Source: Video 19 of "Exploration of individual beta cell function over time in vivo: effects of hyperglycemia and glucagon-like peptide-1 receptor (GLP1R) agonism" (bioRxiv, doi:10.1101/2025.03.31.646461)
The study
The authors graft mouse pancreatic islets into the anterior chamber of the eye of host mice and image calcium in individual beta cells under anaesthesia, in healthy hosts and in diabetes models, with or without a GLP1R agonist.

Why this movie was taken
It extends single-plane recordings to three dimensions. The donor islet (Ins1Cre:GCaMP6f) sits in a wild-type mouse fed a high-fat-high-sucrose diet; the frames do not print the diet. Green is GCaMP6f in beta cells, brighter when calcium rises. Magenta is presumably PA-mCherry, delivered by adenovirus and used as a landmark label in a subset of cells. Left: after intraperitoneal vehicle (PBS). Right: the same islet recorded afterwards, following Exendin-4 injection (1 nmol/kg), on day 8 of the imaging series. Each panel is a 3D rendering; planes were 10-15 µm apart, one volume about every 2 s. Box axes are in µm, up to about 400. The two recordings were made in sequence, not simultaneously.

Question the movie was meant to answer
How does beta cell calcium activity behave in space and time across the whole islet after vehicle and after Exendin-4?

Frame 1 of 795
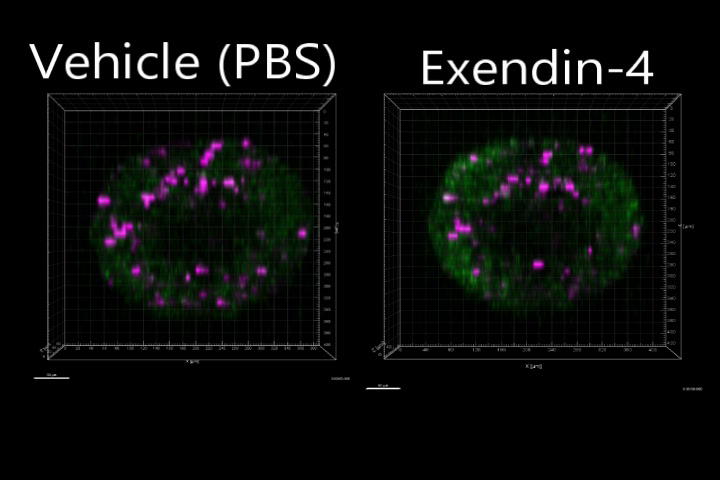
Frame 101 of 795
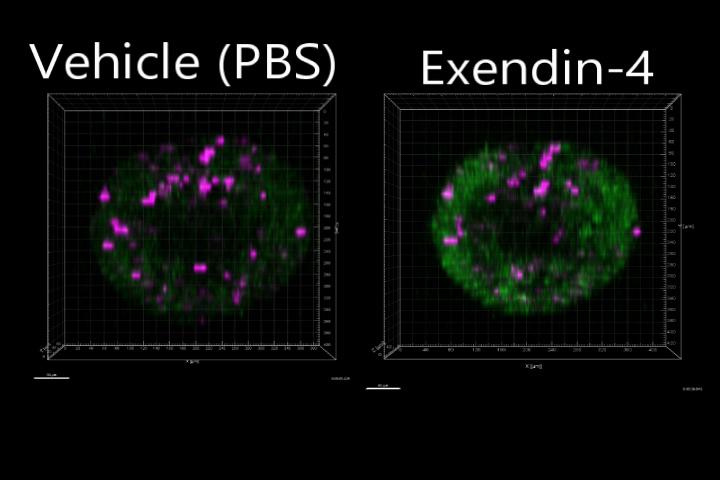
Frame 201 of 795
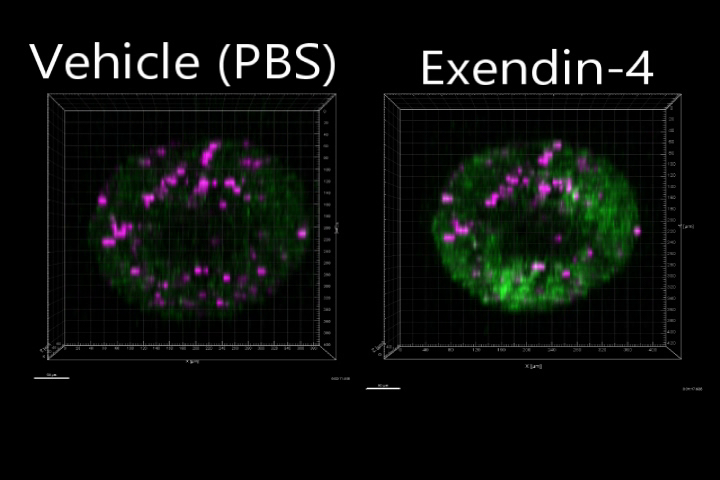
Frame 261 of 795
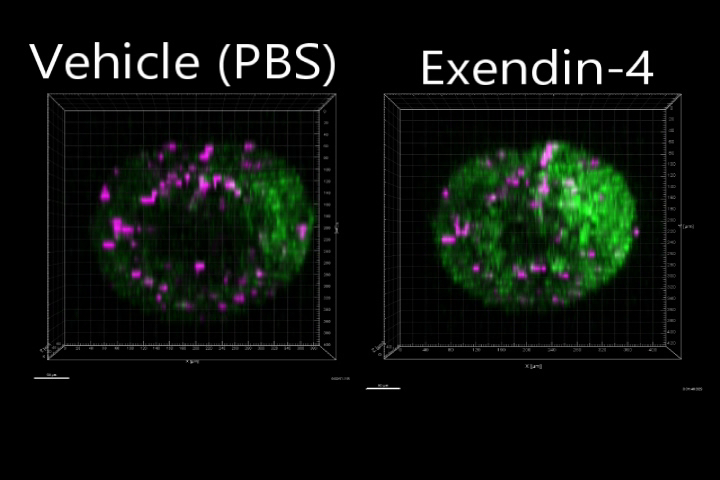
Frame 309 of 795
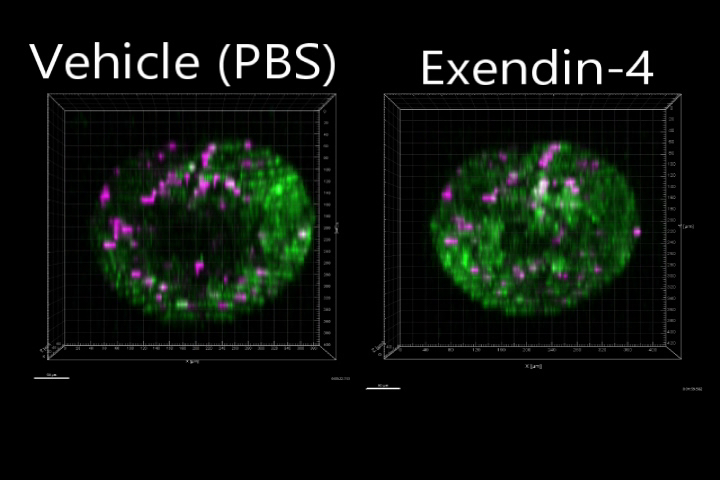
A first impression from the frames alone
Fast pulses appear grouped under a slow strong-weak-strong envelope, like compound oscillation. Pulses are strong and broad up to about 363, weak around 408-533, then strong again from 566. Faint pulses continue on the flanks in the weak stretch (453, 476, 498-521, 544). Isolated islets are known to show compound oscillations, in which fast electrical bursts ride on slower metabolic cycles lasting minutes. The summary treats the quiet spell mainly as variability that argues against a drug effect. If it is one phase of a slow rhythm, comparing short vehicle and drug recordings depends strongly on where each falls in the slow cycle. The growth of vehicle pulses from near silence to strong activity could be the rising part of a similar envelope. Only about one slow cycle is visible, so periodicity is not shown.

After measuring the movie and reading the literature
Fast islet calcium pulses under a slow swell
In a mouse islet grafted in the eye, quick calcium pulses swell, nearly fade and swell again over about three minutes, and one sister recording made without any drug shows such slow swells three times.

Beta cells in an islet fire calcium pulses together. In the Exendin-4 half of this movie the pulses are strong, nearly vanish, and return. Mean rim green is 50 at frames 200-400, 23 at 400-545 and 46 afterwards. Small pulses continue in the weak stretch, but the share of rim pixels lighting up falls from 74-95% to 38-48%. The described observation is confirmed, for one islet and one slow cycle.

Optics do not explain it well. Magenta landmark cells are as visible in the weak stretch as in the later strong one, and the same measure detects a true depth jump in the vehicle panel. They were somewhat more visible at the first crest, so a small depth or bleed-through contribution remains. The final frozen frames were left out.

One cycle cannot show a rhythm, and I ran no test against random noise. Sister recordings help. Four of 11 recordings in six movies have large slow envelopes: Ex-4 in videos 15, 16 and 19, and video 8. Two of 11 contain two or more slow peaks. The clearest is an HFHS islet on day 0, with no injection stated: peaks at 61, 332 and 564 s, with fast pulses on the last two. This argues against a single injection transient and against the drug as the only cause. Videos 8 and 15 probably show the same islet.

Several results weaken the claim. Fast pulses clearly ride the crests in only 2 of 11 recordings; other large swells are mostly smooth, and in video 16 the clear pulses lie between highs. A chow islet after Ex-4 also has one swell of similar relative size (1.23 against 1.34), so the pattern is not specific to diabetic hosts. Landmark signal falls in the low phases of videos 15 and 16. The envelope peaks at different times around the rim, frames 215 to 347.

Compound oscillation remains the best explanation, at about 65%. Its metabolic origin is untested, as is the vehicle build-up as half of a similar cycle. The caution about short recordings is reasonable but limited: two of two one-plane vehicle recordings in stressed hosts stay nearly flat for 12 min, so slow phase alone does not explain the reported rescue there.

The paper plots this trace in Fig. 4J and related ones in Figs 2H, 3F and 3J, without naming a slow rhythm in the passages read. Mixed oscillations with slow periods of 1-10 min are already reported in living mice. What is left as new is the setting, so interest is moderate.

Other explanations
1. One-off transient after injection: about 15%. For: only one cycle here, minutes after injection; chow Ex-4 (video 18) also has a single swell. Against: video 8 has three swells with no injection stated; but it is another islet.
2. Changing blood glucose or anaesthetic depth: about 14%. For: neither is plotted against time; only ranges are given. Against: three swells about 4-4.5 min apart in video 8 would need these to cycle. Not tested.
3. Depth or focus change: about 4% as the main cause in video 19. Against: landmarks match a strong stretch. It is less excluded in the sisters: landmark pixels fall from 830 to 561 in video 16 and 779 to 693 in video 15 between high and low phases, and magenta also dips in video 8; green bleed could explain part.
4. Chance grouping of pulses: about 2%. Against: rim-wide fall in recruitment; no surrogate test was run.
Ex-4 as sole cause of slow rhythms is contradicted by video 8, but Ex-4 enlarging them is open.

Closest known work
Nearest: PMC8289414 (eLife 2021; passages opened): fast, slow and mixed oscillations in control islets in vivo, mixed most common, slow periods about 1-10.3 min, fast about 4 to 20-31 s. Same: pattern and period. Differs: native pancreas, glucose injection, no diet stress or GLP1R agonist. Left as new: only the setting (eye-grafted islets in HFHS hosts, before and after Ex-4) and the staggered envelope in one islet.
PMC8021717 (passages opened): slices; fast bursting highest at slow peaks, lowest at nadirs.
PMC10826511 (passages opened): Ex-4 in healthy slices; fast on slow, slow part filtered out of the activity analysis; cites cAMP cycling in phase with slow cycles.
PMC8397709 (passages opened): same eye platform, HFHS mice; 30 s connectivity windows; passages seen do not separate slow from fast.
PMC4042069: search result only, not opened; GLP-1 raises ATP in a beta cell subnetwork.

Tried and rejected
Depth loss as main cause in video 19 (landmarks). Saturation and background. Slow rhythm created only by Ex-4 (video 8). Slow-power fraction alone as a marker: rejected, because nearly flat vehicle traces score 0.48 and 0.53 (videos 15, 16) with slow ranges of only 0.31 and 0.22 of baseline. Slow range alone: rejected, because chow recordings reach 0.92-1.84 (video 14) and 1.23 (video 18 Ex-4), against 1.34 here. First video 8 mask had 155 pixels; replaced by 3,738 rim pixels, chosen by green excess in the same data, with closely matching peak times. Not run: surrogate test, connectivity by slow phase, other HFHS and Gck sessions (videos 9-13).

